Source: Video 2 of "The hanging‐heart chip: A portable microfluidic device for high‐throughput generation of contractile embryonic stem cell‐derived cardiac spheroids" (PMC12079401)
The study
The authors build a pump-free chip, operated with a hand pipette, in which mouse embryonic stem cells (D3 line) are cultured in hanging droplets to form embryoid bodies and then cardiac spheroids. The chip has one channel with 50 through-holes, each 2 mm wide, in its base; a droplet hangs from each hole.

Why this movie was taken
It documents how the chip is operated at the cell-loading stage, when a suspension of D3 cells in differentiation medium is pipetted into the channel inlet. The round openings are the through-holes. The movie begins with a view of several holes and ends with a closer, darker view of a single one. No fluorescent marker is described; the purple tint is not explained. The printed clock runs from 00:00:05 to 00:01:19, apparently h:min:s; it is not stated whether it runs continuously between views. No scale bar is visible in the first or last frame, and the loading density is not given for this movie.

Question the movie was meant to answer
What happens in the channel and the holes during and after loading, and where are the cells over time?

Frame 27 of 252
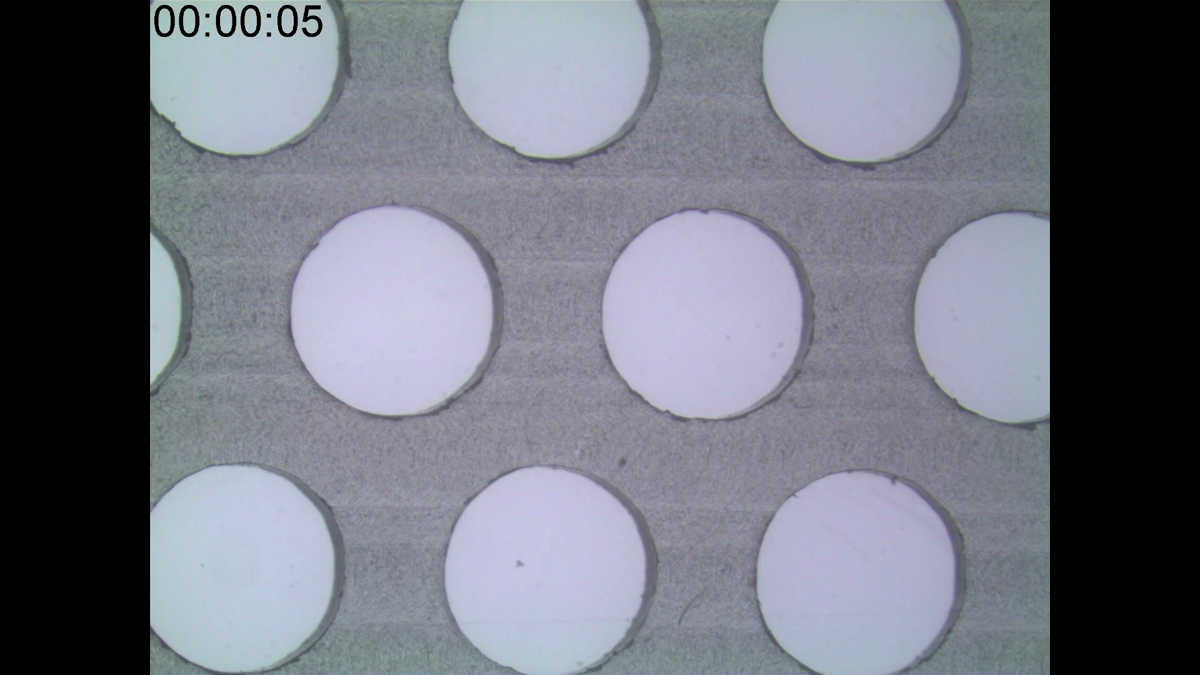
The system is a suspension of mouse D3 embryonic stem cells about to be parcelled into hanging droplets, where the cells have no solid floor to attach to. Medium pipetted into the channel should enter each 2 mm through-hole and be held there by surface tension as a droplet bulging below the chip. In hanging drops generally, cells denser than medium sink to the curved air-liquid interface, which gathers them at the lowest point. Contact there lets E-cadherin join them into an embryoid body over hours to a day, and differentiation toward beating cardiac tissue takes days more. This movie can therefore test only the first step: whether cells reach every hole, and whether they leave the channel floor and collect in the droplets.

At 5 s the channel appears still unloaded. The holes are evenly bright from edge to edge, with no meniscus shading of the kind a curved droplet would cast and no drifting haze of cells. The few isolated specks in and between the holes are probably debris, since some are much larger than a single stem cell. Absence of cells is not proven, because at this magnification one roughly 10 µm cell would span only about a pixel.

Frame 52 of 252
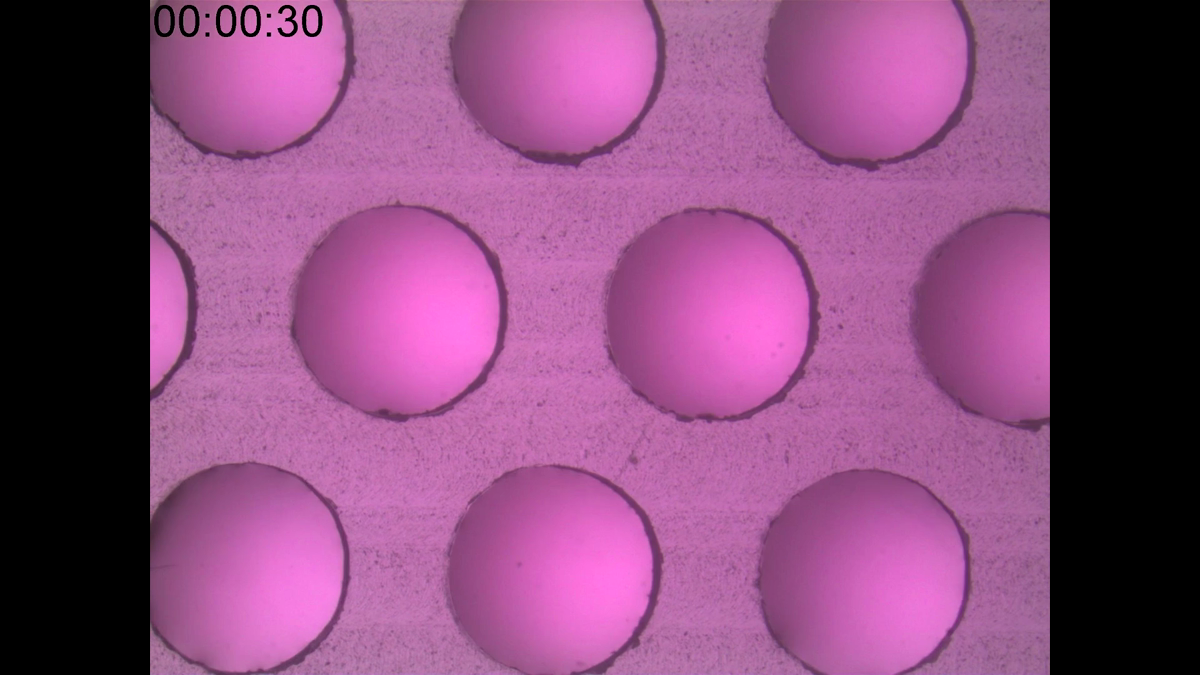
The cell suspension has now been delivered to every hole in view, and surface tension is holding the liquid as hanging droplets. The medium, tinted probably by phenol red, enters at about 10 s behind a dark curved air-liquid front. This front crosses the holes one after another, lingering at their rims, and leaves the field by about 24 s. Small dark pockets at some rims, probably trapped air or unwetted edge, are largely gone by 30 s.

The droplets bulge as soon as they fill, because their lens-like shading is already strong at 16 to 18 s. They relax a little by 22 to 23 s, then bend again in one step at about 24 s, as the front clears the last corner, and hold that shape to 30 s. Curvature therefore follows channel pressure from moment to moment, and the bright zones are not gathered cells. Fine specks stand out on the wetted floor, but cells cannot be told from surface texture. Stem cells typically sink only micrometres per second, so most are probably still suspended. The most distinct speck within a hole stays put through filling, so it probably lies outside the liquid.

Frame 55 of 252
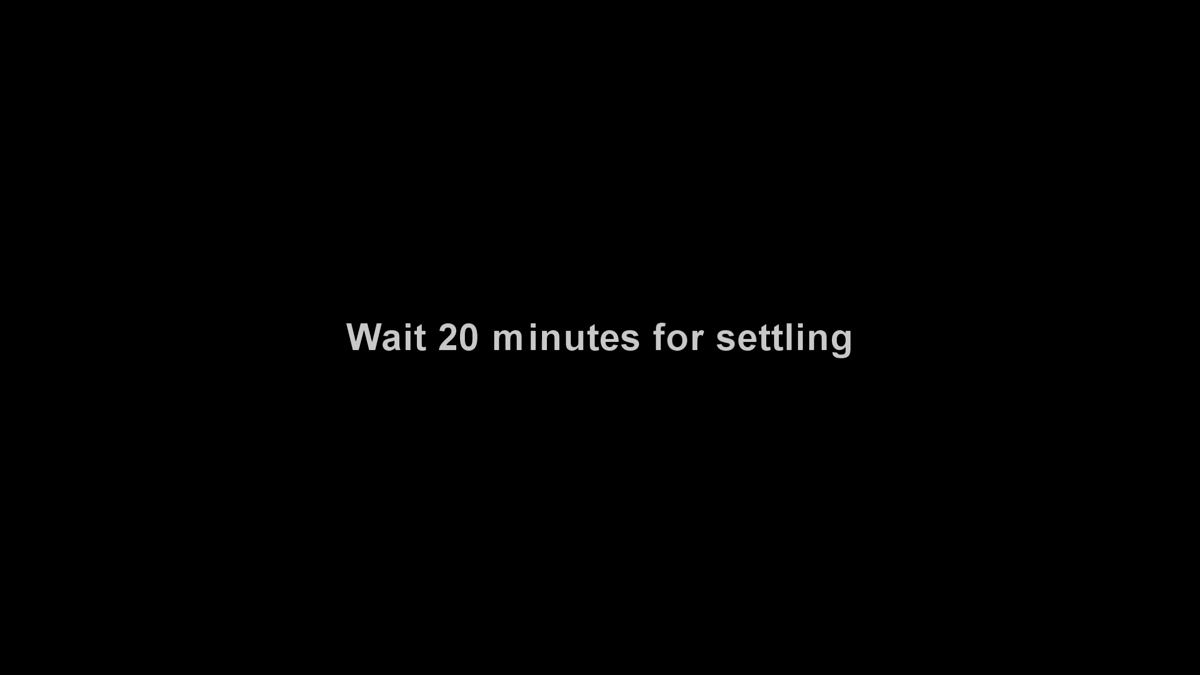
The cells are now left to sediment: a title card announces a 20-minute wait and itself shows no cells. With pipetting stopped, gravity should dominate. A single stem cell about 10 µm wide and slightly denser than medium sinks at roughly 2 to 3 µm per second, or about 3 mm in 20 minutes. That is probably enough to clear the liquid above the holes and carry those cells down to the droplet's lower surface, although weak convection could slow or scatter them.

Cells suspended above the solid floor between holes would instead land on that floor, so settling alone should not gather every cell into a droplet. Twenty minutes allows first contacts and some early cadherin adhesion, but is too short for a compact embryoid body.

The loading clock stopped at 30 s, so it does not cover this wait.

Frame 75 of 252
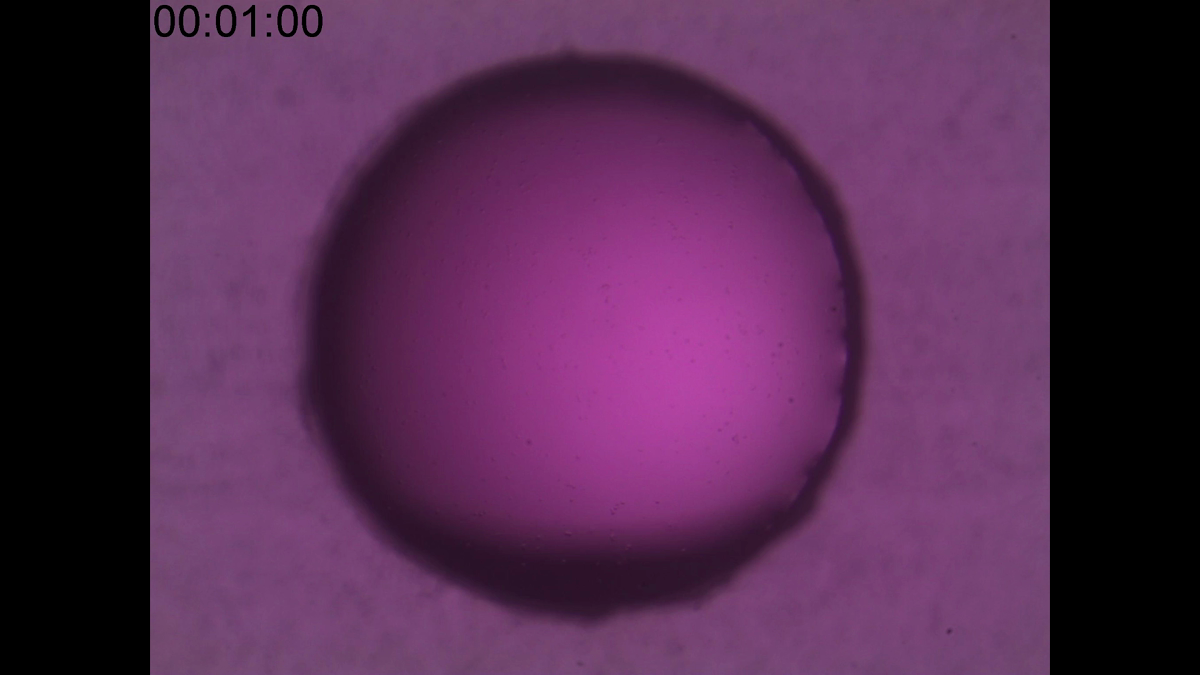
The 20-minute wait has just begun, and the stem cells in this hole are still thinly scattered, with no mass at the droplet's lowest point. The clock has restarted and reads one minute. In this closer view of one hole the droplet is held at the rim, and fine specks are spread across the opening and into its shaded margin, with a few pairs or small clusters. Taking the hole as 2 mm, most span roughly 10 to 30 µm, which fits single cells or small clumps, although debris is not excluded. Their sharp outlines against the blurred rim suggest they lie near one surface, probably the droplet's lower interface.

A sparse layer is expected this early: at 2 to 3 µm per second, a minute lets only cells that started within about 0.2 mm of the interface land, and most should still be sinking from the liquid above. Once cells land, only the downslope part of their weight moves them inward, and that force fades near the flat bottom. The off-centre bright zone is more likely lensing by the meniscus than anything the cells do.

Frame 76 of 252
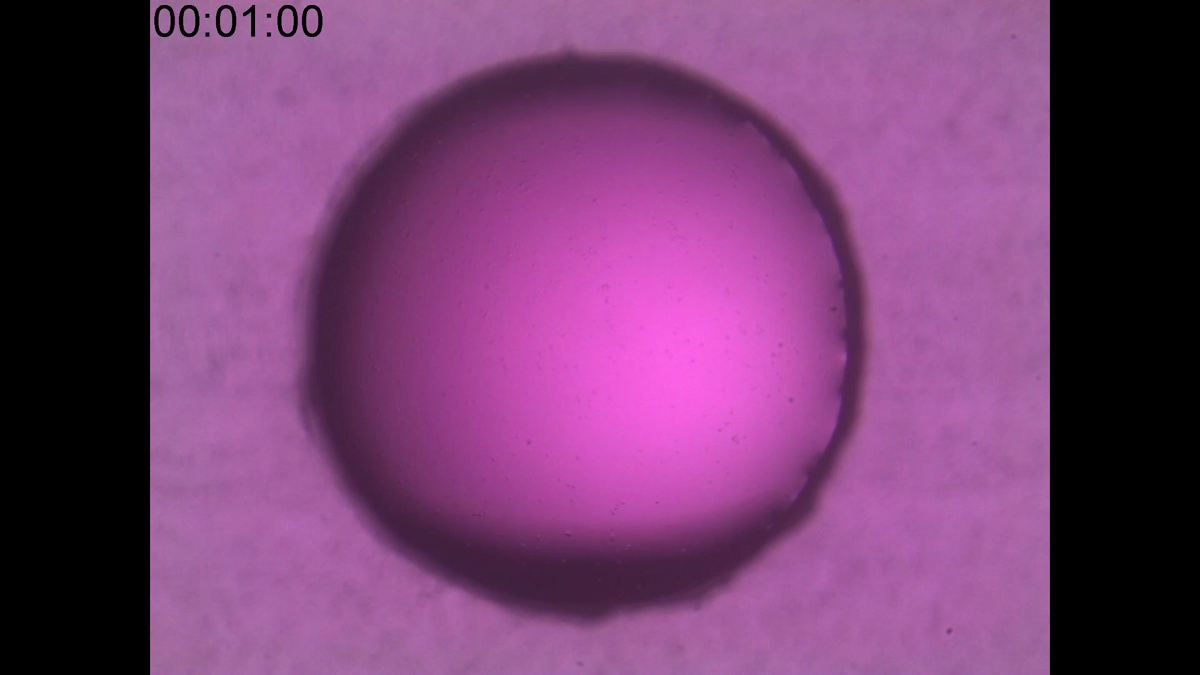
The droplet and its stem cells did not visibly change over this interval. The single cells and small clumps keep the same positions and spacing, including the little group near the shaded margin, and the droplet stays held at the same rim. The whole view brightens, solid floor and droplet alike, so this is most likely a video fade-in or exposure change. A shift in the medium's pH or in droplet curvature would have altered the liquid but not the floor.

This stillness says little about whether the cells have finished settling. The clock still reads 1:00, and with the hole taken as 2 mm, one pixel is nearly 4 µm, so a cell creeping at a few micrometres per second would hardly move between these frames. It does rule out brisk stirring inside the droplet at this moment only if real time passed between them. The cells remain scattered, with no aggregate at the lowest point.

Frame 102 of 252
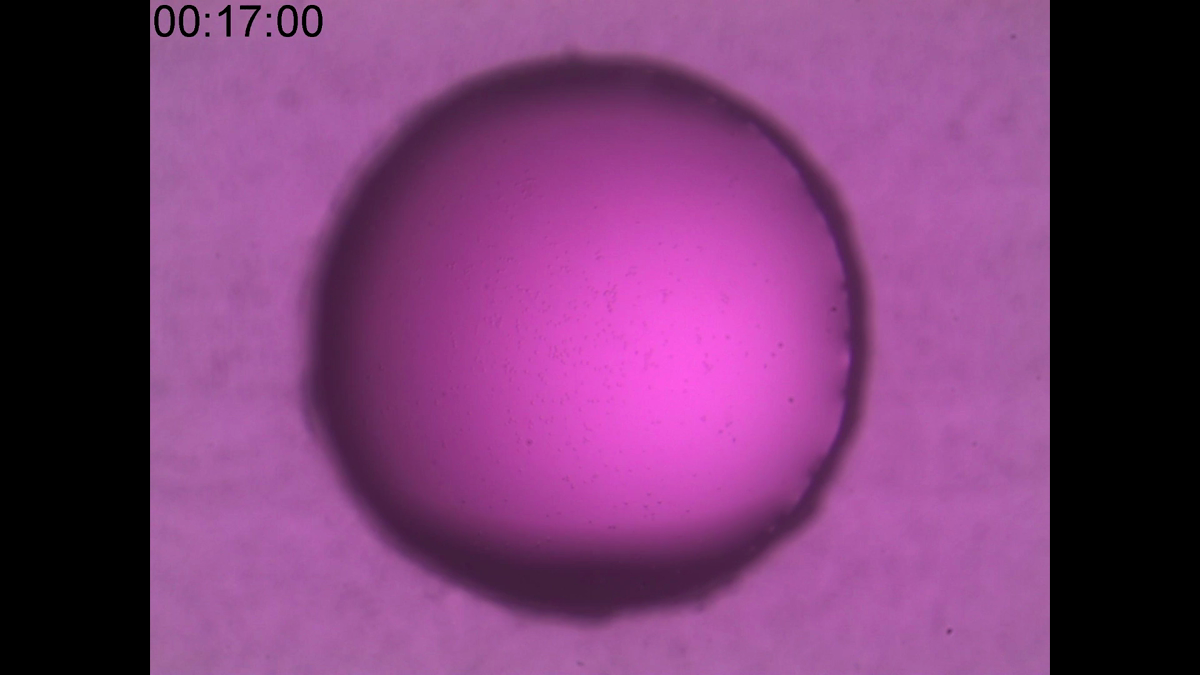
The stem cells are now sedimenting onto the droplet's lower surface and sliding down it toward the lowest point. The clock advances from 1 to 17 minutes, so this is the wait itself. Countable fine specks within about 0.2 mm of the middle roughly triple, clearly by about 9 minutes and further by 15 to 17, while the outer margin thins. The total also rises, so newcomers have probably rained down from the liquid above, as sinking at 2 to 3 µm per second would allow.

The landed cells converge as a pattern. From one minute to the next their distances from the middle shrink by about 6%, so a cell 0.35 mm out creeps inward at roughly 20 µm per minute, and nearer ones creep more slowly. That is what gravity should do on a bowl-shaped interface, where the slope, and so the downslope pull, falls to zero at the bottom. The droplet's shading hardly changes, so a change of lens is an unlikely cause. Several coarse specks do not join this movement and are probably debris.

The gathered cells remain a loose scatter rather than an aggregate, so any cadherin adhesion cannot yet be judged.

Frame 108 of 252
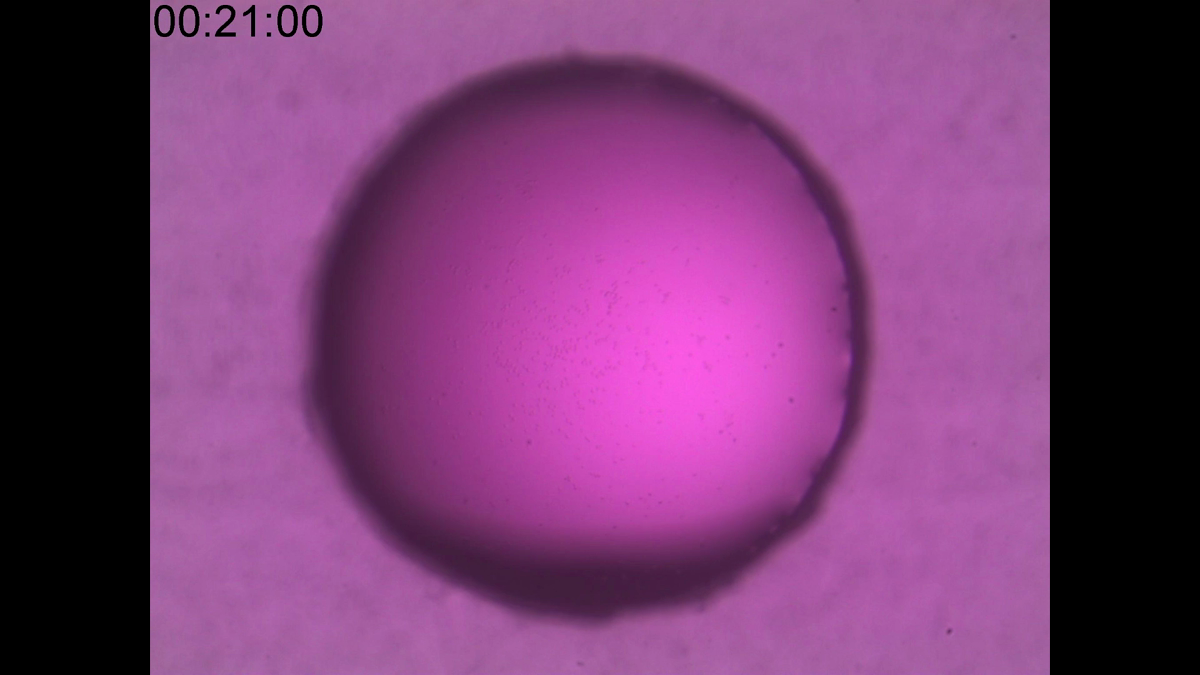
The stem cells keep gathering toward the droplet's lowest point, with no clear slowdown. Over these four minutes the fine specks within about 0.2 mm of the middle rise by roughly 40%, while the total over the hole rises much less, so cells already landed are moving inward more than new ones are arriving. The half-radius of the inner layer shrinks from about 0.30 to 0.26 mm, and neighbouring specks still converge by about 6% per minute. Gravity acting along the curved surface is enough to explain this, without cells pulling on one another.

Several coarse specks, including some near the rim where the interface should be steep, have not moved. Freely sliding cells there would have crept visibly inward, so these fit stuck or external debris. The droplet's edge and shading also hold steady, giving no sign of marked evaporation or sagging.

Twenty minutes have now passed since the first clear frame of this view, matching the stated wait. The cells are concentrated but still spaced apart; many still lack the contact that cadherin adhesion needs, and no embryoid body has formed.

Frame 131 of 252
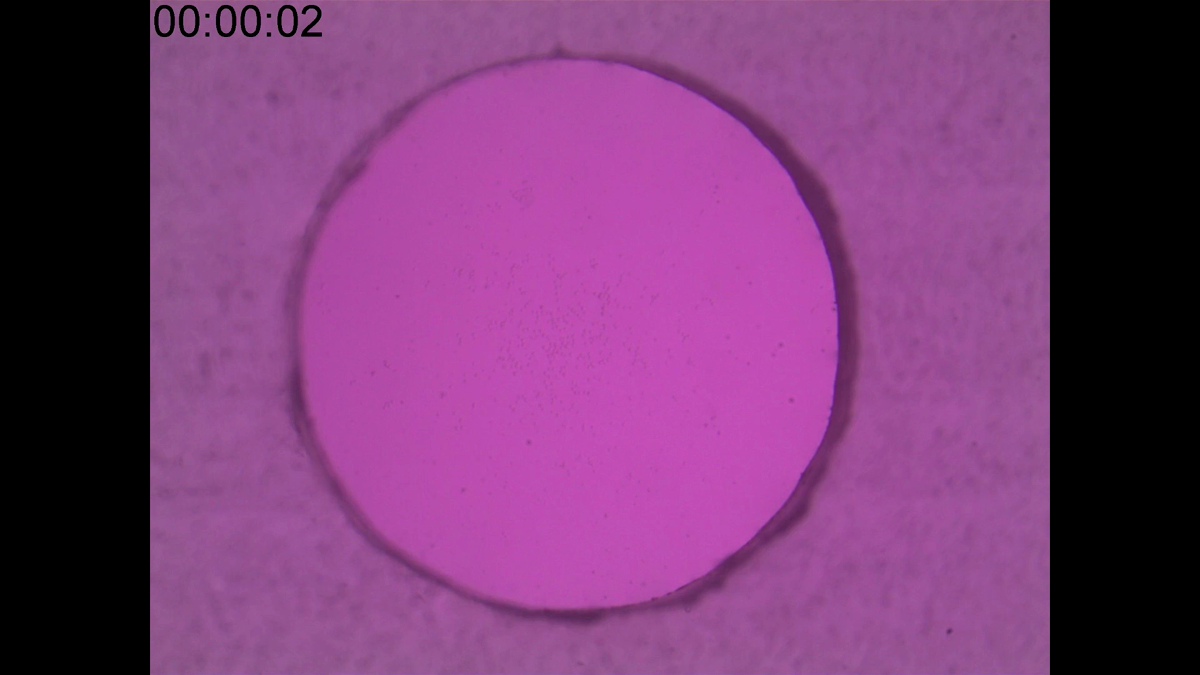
The stem cells are entering the wash step with their loose central layer still in place, while the liquid surface that holds them has changed shape. The strong lens-like shading across the hole is gone, leaving it evenly bright to a thin rim, so the droplet's lower surface has probably flattened. The change itself is not shown, but the paper's chip-operation movie begins its wash by withdrawing medium from the outlet reservoir, which would lower the pressure that makes the droplet bulge.

The cells keep recognisably the same arrangement as before the cut, about 7% smaller, so this is the same hole and flattening did not scatter them. Part of that shrinkage may be the surface contracting as it flattens rather than further gathering. They are still spaced apart, with neighbours in the core typically about 20 µm from centre to centre and no compact aggregate. A wash would presumably clear cells stranded on the floor between holes, but at 2 s on a restarted clock no flow or removal is visible.

The chip itself has shifted by about 40 µm, yet several coarse specks kept their exact places in the view. They are therefore dust in the optics, not cells.

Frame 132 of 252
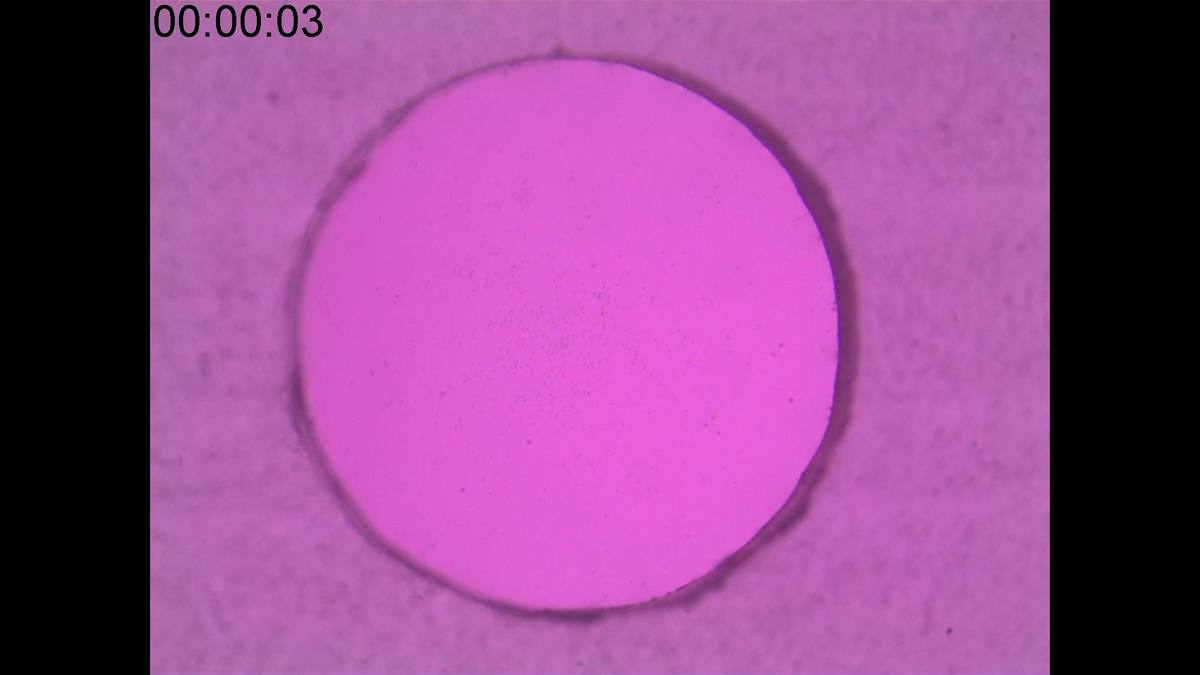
The stem cells are holding still on the droplet's lower surface, and the wash has produced no visible effect yet. Over this one second the loose central group, the small cluster above it and the scattered outliers all keep their positions and spacing. With the hole taken as 2 mm, one pixel is nearly 4 µm, so flow dragging the cells at tens of micrometres per second should have shown. Slow creep toward the lowest point would not. Either liquid is not yet moving through the channel, or the cells lie deep enough in the droplet to be sheltered from it.

Droplet and solid floor brighten together, so this is most likely a video fade-in rather than a change in the medium. The hole stays evenly lit, so the probably flattened surface is not visibly bulging again. Stillness this brief cannot show whether cadherin adhesion has begun to hold neighbouring cells together.

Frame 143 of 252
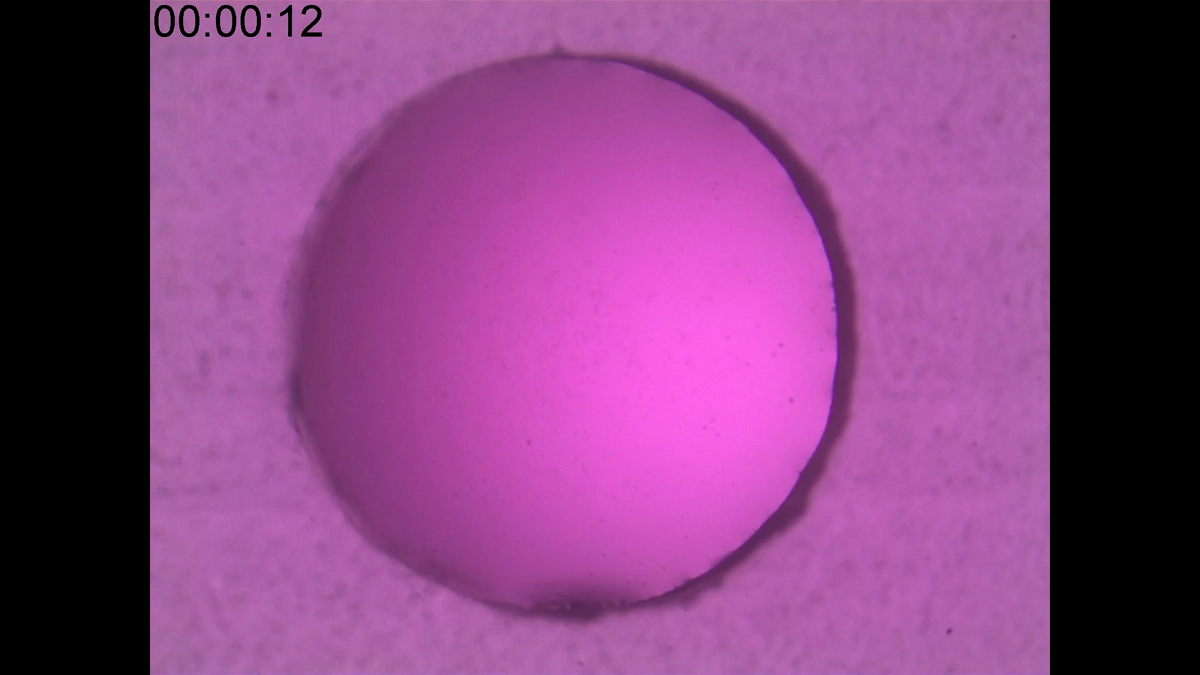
The droplet is made to bulge again, most likely because wash liquid pipetted into the channel raises the pressure. Nothing moves from 3 to 8 s; then lens-like shading returns from 9 s and deepens through 12 s. Its bright and dark sides lie the same way round as in the freshly loaded droplets, so the surface is bending downward; suction drawing it upward should reverse the shading. In the paper's medium-exchange movie, holes likewise shade when liquid is dispensed at the inlet.

The stem cells move with the surface. As it bends, their pattern first spreads by a few percent about the middle, then blurs to a faint mottling, while the solid floor's texture stays sharp. Focus therefore held, and the cells have probably been carried out of the focal plane with the interface they rest on. The coarse specks also stay sharp, but as dust in the optics they say nothing about focus. Some cells could instead have been lifted or dispersed, but no outward streaming is visible. Any early cadherin contacts cannot be tested while the cells are this indistinct.

A dark, blurred patch appears at one rim by 12 s, possibly a steep local meniscus, trapped air or an arriving air-liquid front.

